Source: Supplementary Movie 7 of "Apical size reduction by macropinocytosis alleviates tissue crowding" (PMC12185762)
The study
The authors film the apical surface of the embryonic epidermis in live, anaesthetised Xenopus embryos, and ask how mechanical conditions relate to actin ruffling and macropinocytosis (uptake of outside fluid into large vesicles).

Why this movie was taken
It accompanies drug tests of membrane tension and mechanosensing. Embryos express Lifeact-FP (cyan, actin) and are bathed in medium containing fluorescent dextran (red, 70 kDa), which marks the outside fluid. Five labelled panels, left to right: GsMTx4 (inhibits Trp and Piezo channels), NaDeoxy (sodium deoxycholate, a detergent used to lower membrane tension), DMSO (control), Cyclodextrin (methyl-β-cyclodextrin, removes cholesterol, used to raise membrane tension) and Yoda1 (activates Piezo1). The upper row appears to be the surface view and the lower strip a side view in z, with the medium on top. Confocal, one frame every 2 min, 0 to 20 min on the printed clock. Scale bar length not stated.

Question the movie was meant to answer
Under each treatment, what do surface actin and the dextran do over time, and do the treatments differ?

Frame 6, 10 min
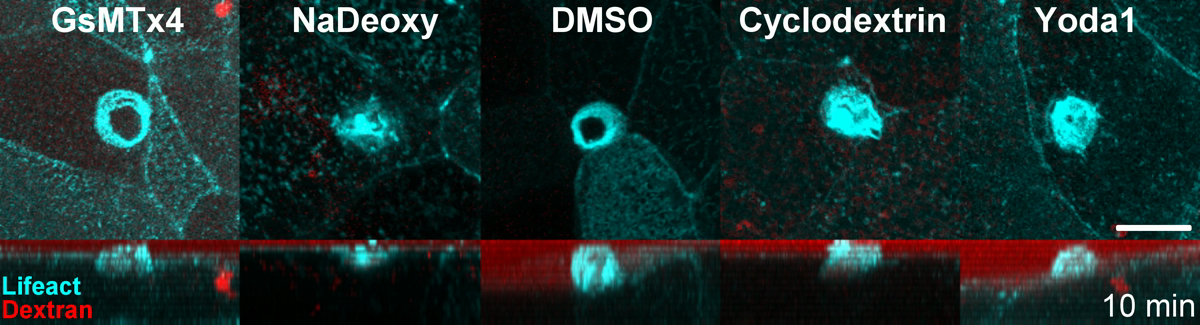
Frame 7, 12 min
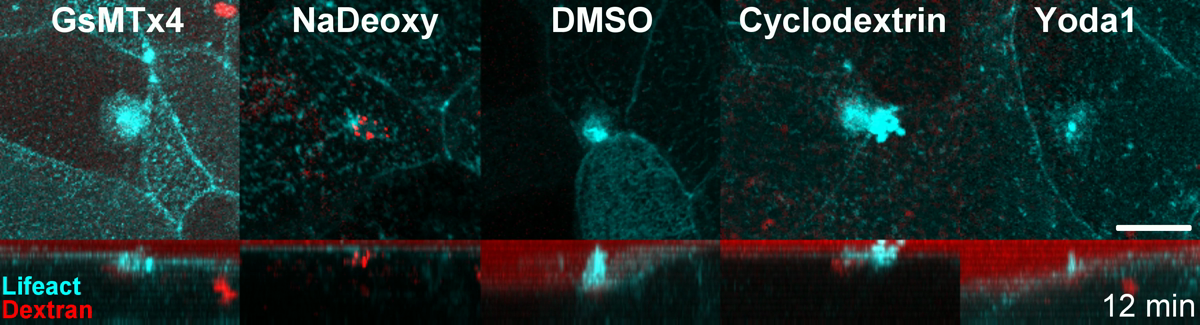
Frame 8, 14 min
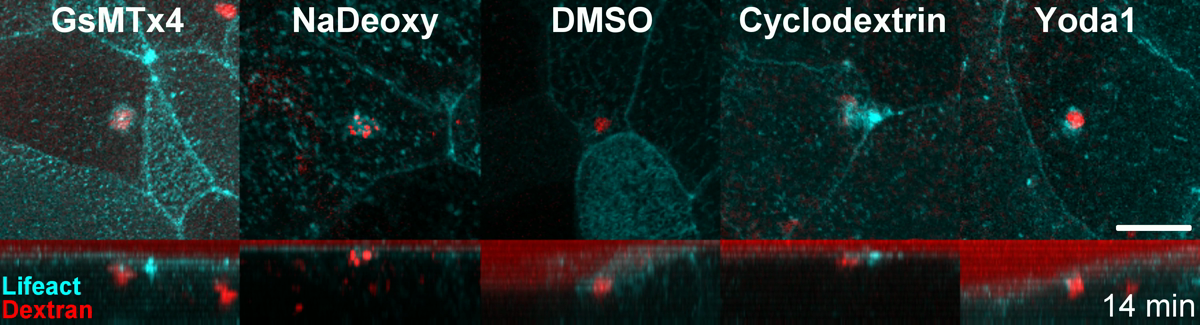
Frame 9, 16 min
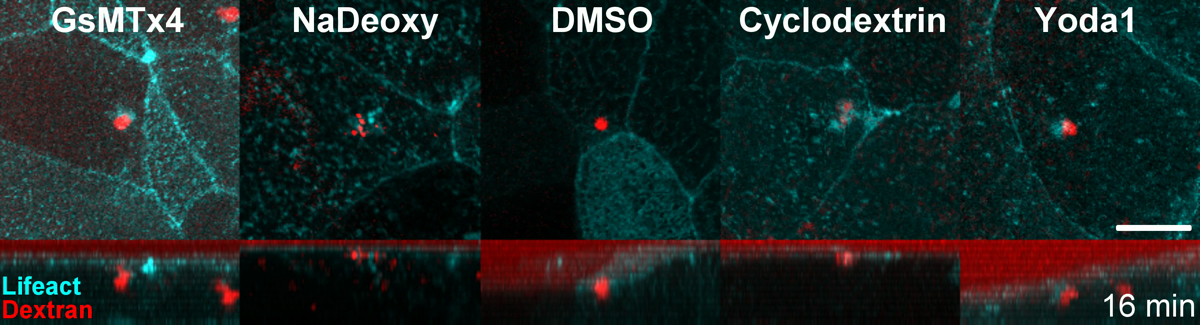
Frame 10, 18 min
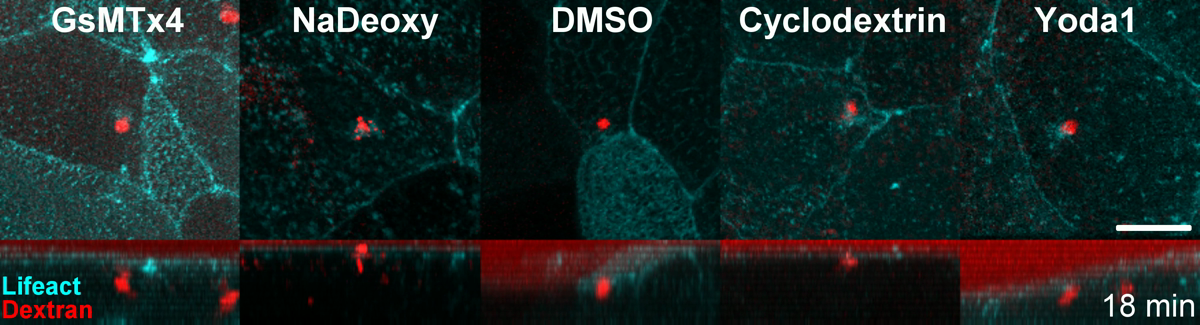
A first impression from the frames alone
Dextran patches glide steadily sideways across the epithelium while junctions stay nearly still. From 10 to 20 min a dextran patch near the lower edge shifts in the same direction each frame, at about a third of a scale bar per 2 min at first and then more slowly. Between 10 and 12 min at least two other faint patches seem to shift by a similar step. The nearby junction hardly moves, and the persistent patch appears to reach and pass its line around 16-18 min. A vesicle inside one cell should not cross a junction. Inference: this may be dextran held in mucus or surface-bound material sliding over the apical membrane, or a moving contour where the imaging plane cuts medium above an undulating surface. Xenopus epidermis is known to secrete mucus and drive flow with cilia, but neither is labelled here. If the patches are extracellular, surface dextran alone should not be counted as uptake under this drug.

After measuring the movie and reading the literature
A few dextran specks slide over still cells
In one cyclodextrin-treated embryo, a bright dextran patch and a few fainter ones shift sideways together while the cell borders stay put, most simply because the embryo is creeping past material stuck to the glass or held in a thin surface layer, though the movie cannot show which.

The cause of this motion cannot be tested here: there is one embryo, and no glass plane, mucus label or raw stack. What can be tested is the motion itself, and it is real but narrower than it looks. In the cyclodextrin panel a dextran patch near the lower edge moves right by 17, 24, 24, 16 and 23 px per 2 min from frame 5 to 10, about a third of the scale bar at its fastest. Lifeact barely moves. Other spots share the step at first: 3 of 5 between 10 and 12 min and 2 of 3 in the next interval, more than random steps give (p 0.020 and 0.017). Later the company thins to 3 of 11 and 1 of 20. With the main patch masked, the shared step is the leading correlation in 4 of 10 intervals (f1-2, f5-6, f6-7 and, weakly, f7-8). I had first read the later peaks as the whole field moving; they came mainly from that one patch.

The main patch is probably outside the cells. Side strips appear to project the whole field, since off-centre vesicles in other panels appear in them, less clearly in late GsMTx4 frames. The engulfed vesicle stands out below the medium, while the patch adds nothing comparable at f6-f9; small excesses at f5 and f10 count against this. The other patches' depth was not measured.

The simplest cause is a viewing effect. A crop kept centred on one cell turns embryo drift into apparent motion of anything fixed to the glass. Yoda1 gains an empty border late, as shifted frames would, but the cyclodextrin panel shows none. I put this at about 50%. A creeping mucus-like layer is about 25%: tadpole skin secretes mucins, and the ruffle's actin cap lies downstream of its later vesicle, though drag against glass would do the same. A shifting depth contour remains possible (about 12%), since red haze fades as the dextran edge rises.

The motion was not found in DMSO or GsMTx4 nor in Movie 3, the one other testable movie, whose dark display could hide it. No drug effect can be claimed from one embryo. The figures showing dextran or these drugs, the Methods and the supplements read do not report it, and searches found no match. The engulfed vesicle in this embryo appears at the ruffle, stays with the cell and lies below the surface, so its uptake is not in doubt. The deciding test is unregistered stacks including the glass, with a mucin lectin.

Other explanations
1. Thin mucus or surface-bound layer creeping over still cells (about 25%). For: Xenopus tadpole skin has secreted mucins; the actin cap at 12 min lies about 25 px downstream of the later vesicle (872 against 846-851), as if sheared. Against: no label, one embryo; the glass account predicts the same lean.
2. Moving contour where imaged slices cut the medium (about 12%). For: panel red falls 33 to 6 while the dextran edge in the strip rises from row 255 to 250, and many spots do not co-move. Against: separated spots keep one step at f6-8.
3. Vesicles inside cells (about 5%). For: the weak f10 strip excess. Against: f6-f9 show none and spots share a step.
4. Chance linking of noise (about 3% for f5-f8). Against: random-step controls p 0.017-0.037 and main patch track. For f8-f11 the shared motion of the minor spots is not established.
5. Other causes, including a cyclodextrin effect (about 5%): one embryo, not testable.

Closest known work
PMC12185762 (source, opened): same movie; reports engulfed dextran, not extracellular sliding patches.
PMC11514049 (opened at passages): nearest other paper; mucins and lectin-marked secretory cells of Xenopus tropicalis tadpole skin. Same kind of tissue; the passages read have no dextran and no patch tracking. What is left beyond it is only the measured shared step in one embryo.
PMC3885658 (listing only): labelled cyclodextrin uptake in Caco-2 cells; different question.
PMC10419274 (listing only): nonspecific surface binding in general.
No hit in seven searches described this motion.

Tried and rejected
- Claim that the whole red field moves together through f5-f10: dropped. With the main patch masked the shared step leads in only 4 of 10 intervals, none after f8, and 1 of 20 other spots co-move at f9-10.
- Continuous motion from f1: dropped. f2-f5 are at noise.
- Second moving pattern in Lifeact: none globally, only the pre-ruffle focus and actin cap.
- Quadrant correlations were mixed: bottom left agrees f5-8; bottom right gave (35,0) at f5-6 and (-20,0) at f8-9; top right disagreed at f7-9. Gradient and edge effects are likely; not used.
- Actin lean across panels: GsMTx4 contaminated by neighbours, descriptive only.
- Movie 3: zero peak only, display clipped. Movie 2 registration failed around the ruffle.

